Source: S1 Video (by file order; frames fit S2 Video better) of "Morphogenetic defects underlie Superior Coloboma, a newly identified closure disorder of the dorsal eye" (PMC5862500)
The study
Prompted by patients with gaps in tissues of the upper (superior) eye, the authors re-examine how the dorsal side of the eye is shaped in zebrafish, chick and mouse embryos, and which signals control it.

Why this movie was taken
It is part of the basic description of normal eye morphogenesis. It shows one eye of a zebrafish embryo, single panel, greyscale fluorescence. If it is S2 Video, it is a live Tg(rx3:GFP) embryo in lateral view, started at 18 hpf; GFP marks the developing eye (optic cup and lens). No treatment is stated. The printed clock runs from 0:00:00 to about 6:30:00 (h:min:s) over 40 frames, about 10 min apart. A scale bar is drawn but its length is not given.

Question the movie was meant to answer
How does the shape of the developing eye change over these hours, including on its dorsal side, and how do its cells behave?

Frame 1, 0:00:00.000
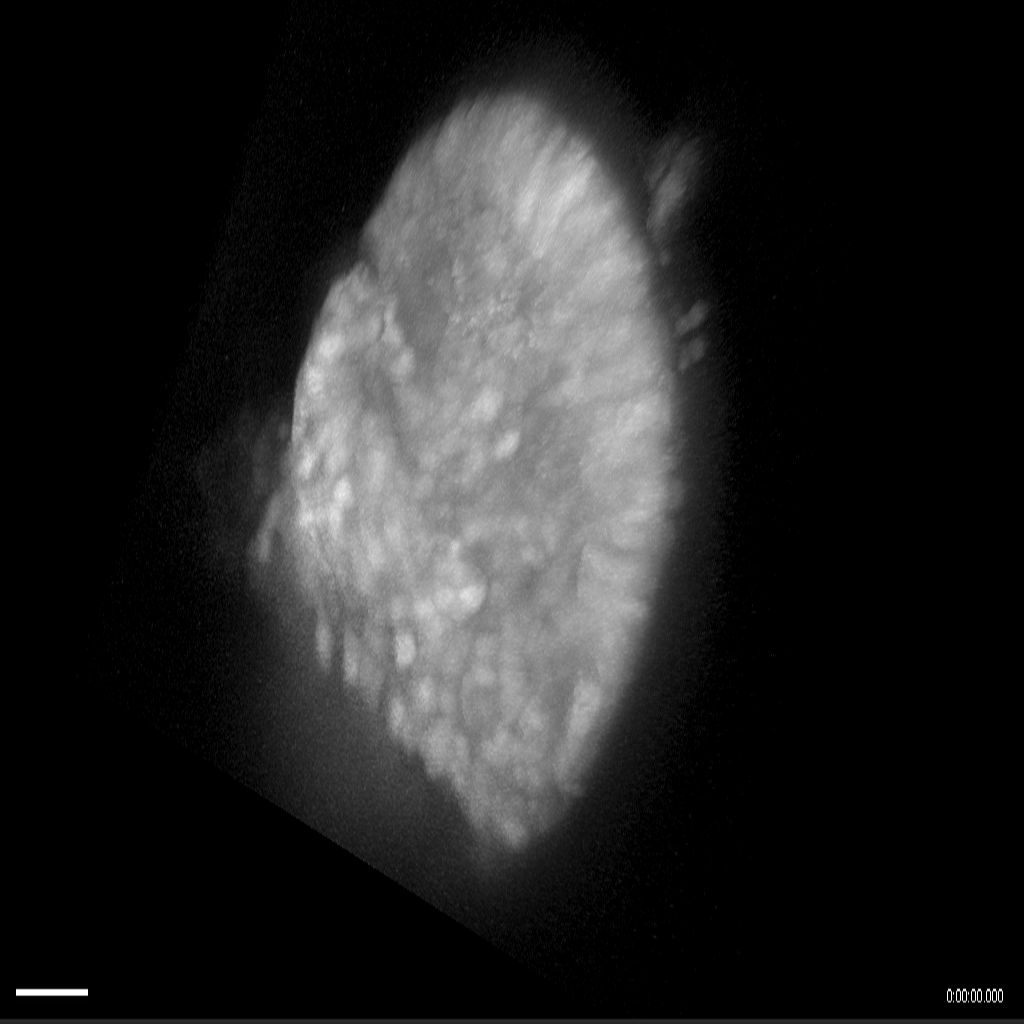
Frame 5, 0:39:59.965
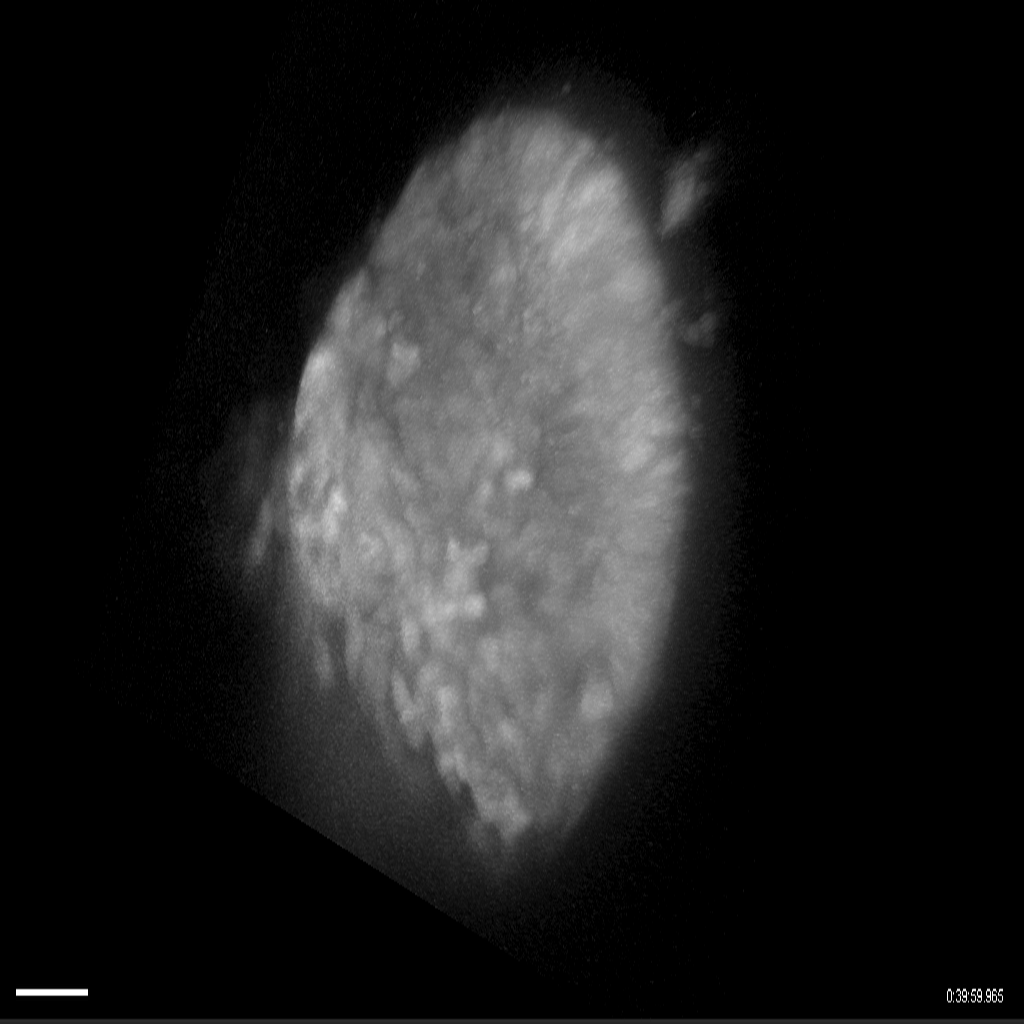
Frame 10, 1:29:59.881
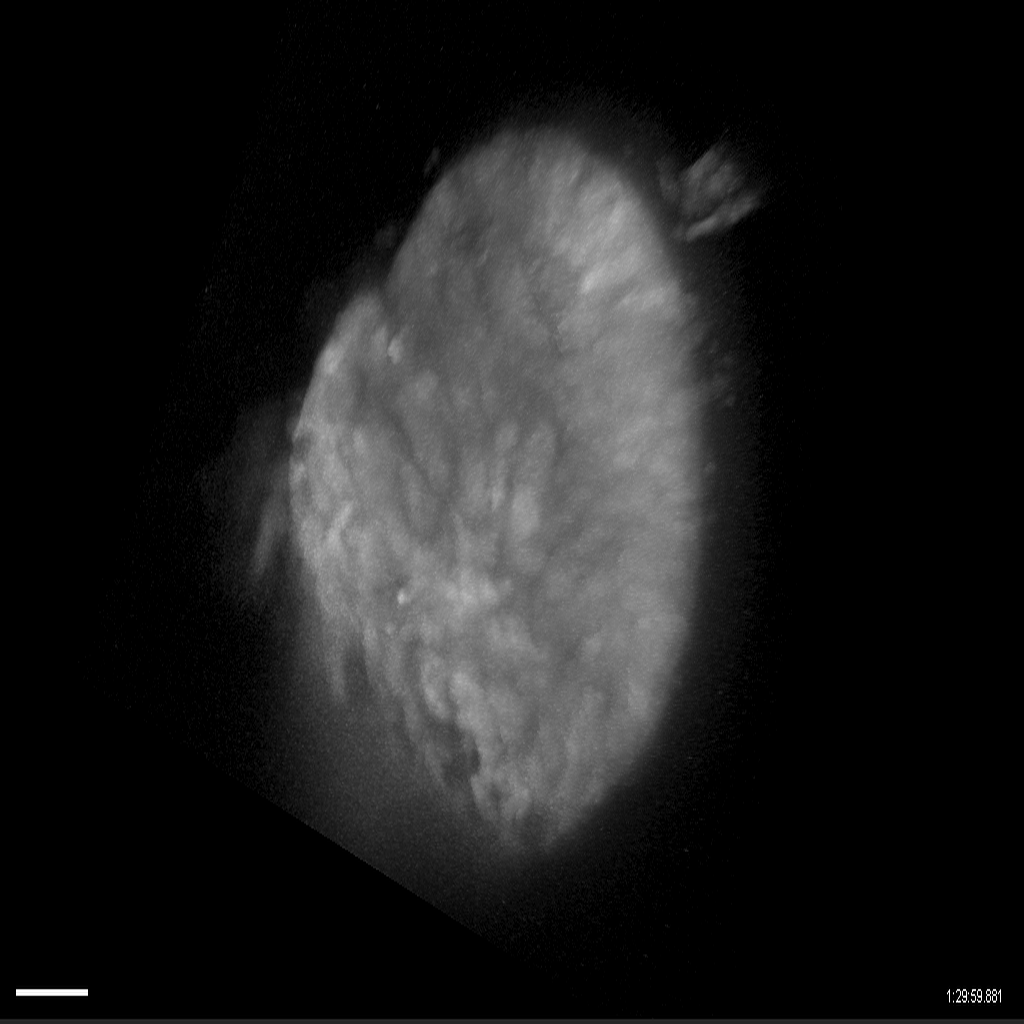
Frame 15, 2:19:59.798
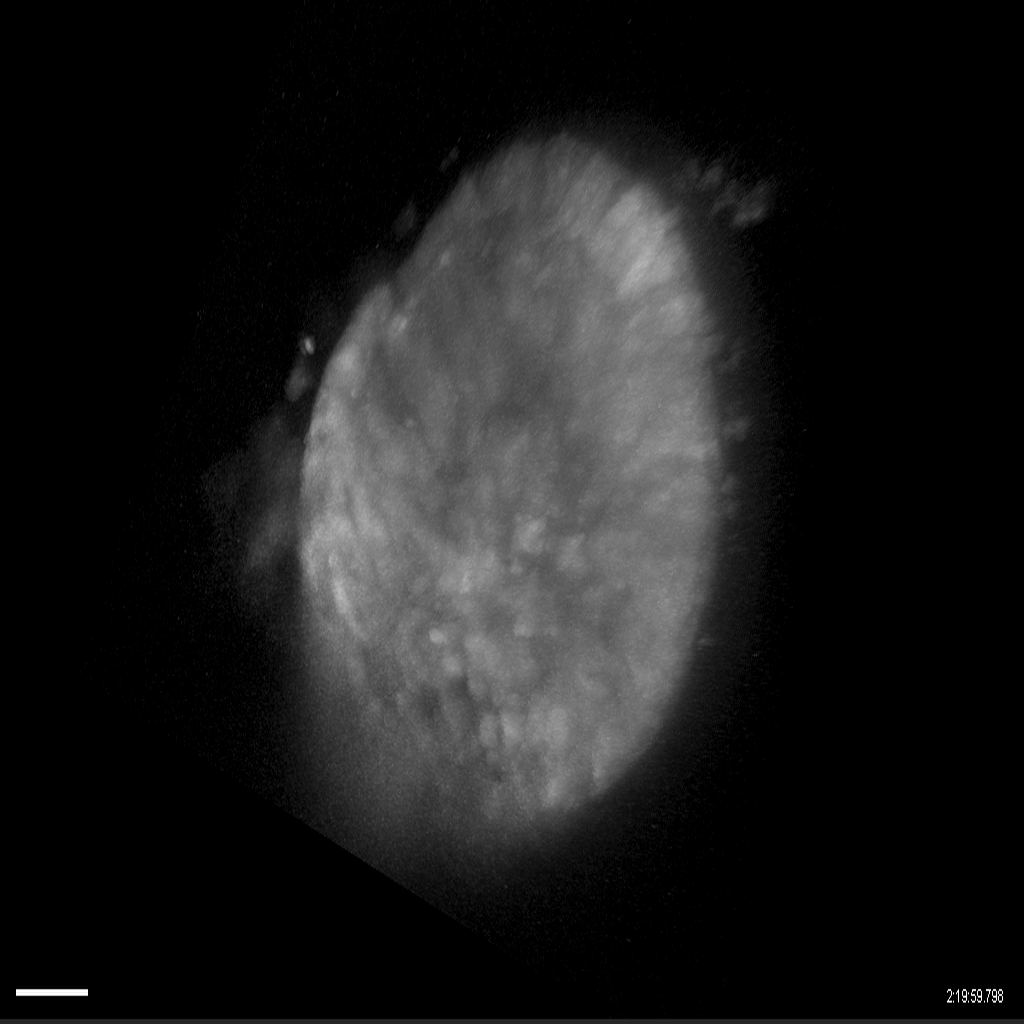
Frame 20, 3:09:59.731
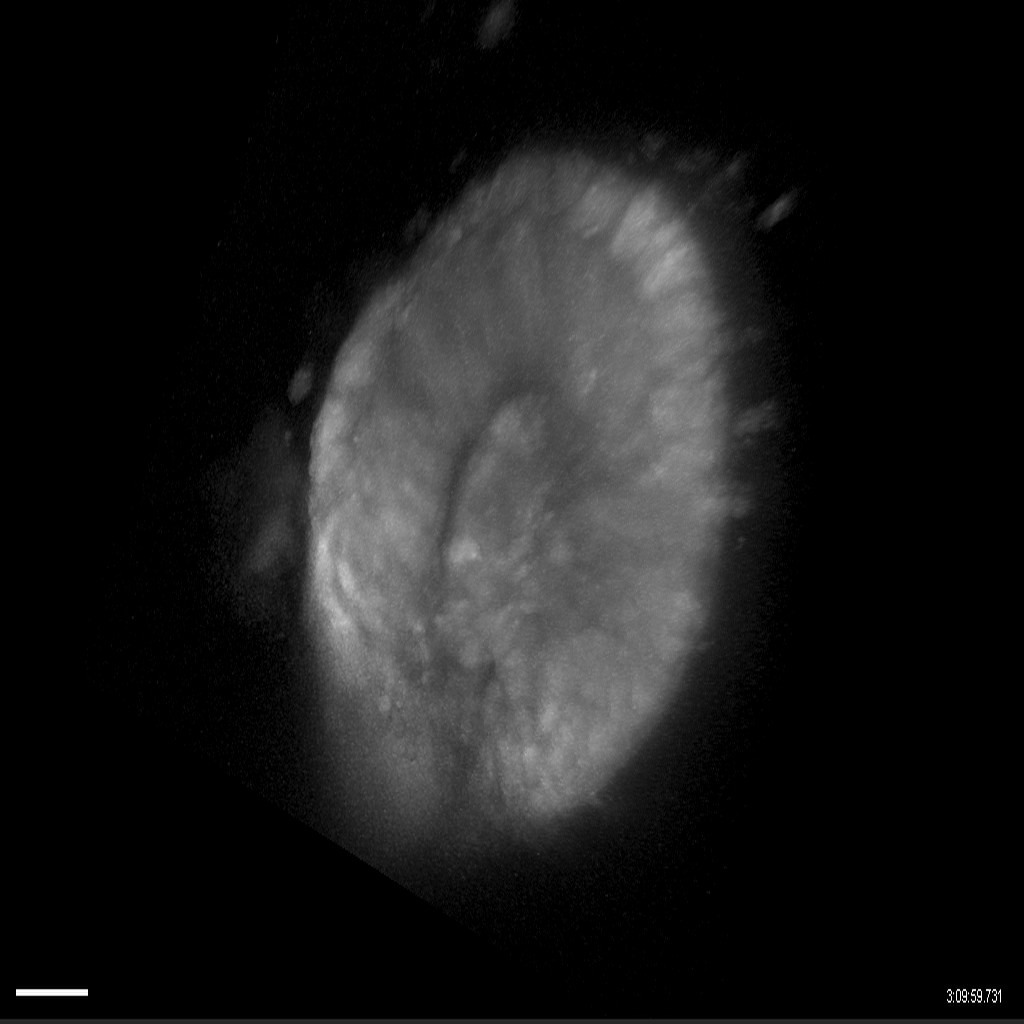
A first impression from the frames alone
The dorsal arc seems to expand between two landmarks while the eye as a whole shortens. Seen: at the start a bright group of columnar cells lies close to the broad-end pole. Over about five hours it slides along the outer wall onto the shoulder away from the notch, then breaks up and dims. The notch site keeps roughly the same distance from the pole. By eye, the span between these landmarks grows by about half, far more than the change in overall width, while the long axis shortens. Inference: broadening of the dorsal end may be local expansion, by insertion of cells from the outer layer, wall thinning or cell flattening, rather than uniform rounding. Known: in zebrafish, outer-layer cells flow around the rim into the retina. The notes describe the broad end filling out but do not identify where tissue is added. Tilt of the eye, or a bright patch made of different cells at different times, could mimic this.

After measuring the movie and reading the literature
Tissue slides along top of forming fish eye
In one filmed zebrafish eye, image texture near the top slides along the wall to one shoulder as the cup forms, spreading apart behind and crowding together ahead, while the visible upper outline does not get longer.

What could not be tested comes first. This is one eye in one flat view, so tilt cannot be excluded, and no single cell was followed. None of the three movies opened can repeat the measurement.

The developing zebrafish eye begins as a dome and becomes a cup around the lens. The first reader saw a bright group near the top slide to one shoulder and proposed that the dorsal wall behind it expands while the eye shortens.

The slide is real in the images. The bright ridge moves from 15 to 71 degrees from vertical, and the arc back to the notch grows by 53% as displayed by frame 34. Because a patch can change membership, I also tracked fine texture along the wall. The arc from notch to patch lengthened by 31-50% in 24 of 24 settings, all on the same eye. Warping a single frame to copy the eye's drift and uniform reshaping gave only 0.87-1.11 times in three trials, against 1.46 for the real movie in the same pipeline. Uniform rounding is therefore not enough.

Some measurements limit this. At middle and deep levels the stretch is mostly near the patch, with crowding beyond it. In the shallowest band the stretch is spread out and the crowding is weak. Streaks pass between depths, and the notch may be the edge of an overlying layer.

Two parts of the reading fail. The video is squeezed sideways about two-fold, judged from the clock digits and the lens. Corrected, the supposed long axis is the short one, and the true long axis goes from 799 to 908 and then 884 px. The upper outline also keeps its length, 1210-1234 px. Material is redistributed in this view; net dorsal growth is not shown. The cause (insertion, flattening, thinning or division) is untested.

S2 Video is this file. The source paper cites it for a lack of 'significant cell movement' in the forming dorsal retina. The fastest sliding, 8-9 px per frame, is in frames 1-13. That is a tension, not a contradiction, since a tissue can slide without cells migrating individually. S4 Fig A looks similar by eye; Fig 4C starts too late to judge.

The nearest work opened, Picker 2009, already describes regional compaction, directed movement and cup rotation. What is left as new is a displacement profile along the dorsal arc of one eye. The deciding test is 3D nuclear tracking or photoconverted marks in the dorsal wall from 18 to 23 hpf.

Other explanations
1) Rigid rotation about the viewing axis: against, the notch sector moves slowly, the shoulder fast and the far flank less; the lower fissure drifts the other way by eye. About 0.05.
2) Tilt, or deeper cells coming into view as the dome becomes a cup: for, lens edge appears only at about frames 16-17, centroid shifts about 58 px, streaks change depth. Against: continuous streaks, and 0-500 lengthens at each single depth (x1.31-1.50). No test available here. About 0.25 as main cause.
3) Brightness wave, bleaching or scaling: against, high-passed normalised texture agrees. About 0.03.
4) Drift plus uniform reshaping of the eye: tested by the affine null in three source frames and falls short for 0-500 and 300-500; only the shallow-band compression overlaps it. About 0.02.
5) The notch is the edge of an overlying layer (RPE or outer layer), not a retinal landmark: plausible; weakens the exact span, not the 300-500 stretch. Compatible with the best explanation.

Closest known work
Nearest: PMC2751823 (Picker 2009, passages read): nasal compaction, directed movement of temporal progenitors round the distal ridge, and a 90 deg anterior rotation of the cup. Same: regional compaction and unequal movement in cup formation. Left as new: a measured divergence-convergence profile along the dorsal arc, in 1 eye.
PMC4337729 (Heermann 2015, passages read): flow round nasal and temporal rims, with 'static dorsal and ventral poles'. Differs: texture next to the displayed top slides here, but exact D/V position is unlabelled, so this is not a contradiction.
PMC6395882 (passages read): bilateral distal flow feeding fissure margins; a 'dorsal fissure' noted under Wnt inhibition.
PMC5380436 (Sidhaye and Norden 2017, passages read): active rim migration, strongest ventrally and temporally.
PMC8530511 (RPE stretching): abstract in search only, not opened.
PMC5862500: source, opened.

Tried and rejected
Dense 2D optical flow: forward-backward errors up to 63 px on the half-scale grid, so not used. Notch by steepest step: unstable after frame 16. Angle kymograph about a fixed centre: confounded by drift, replaced by arc length and rechecked with a moving centre. Dark radial streak above the lens as the sulcus: plausible by eye, unproven. Nasal or temporal identity of the sliding side: unlabelled, left open. Claim that most stretch lies near the patch: narrowed to middle and deep levels, because the shallowest band does not show it.

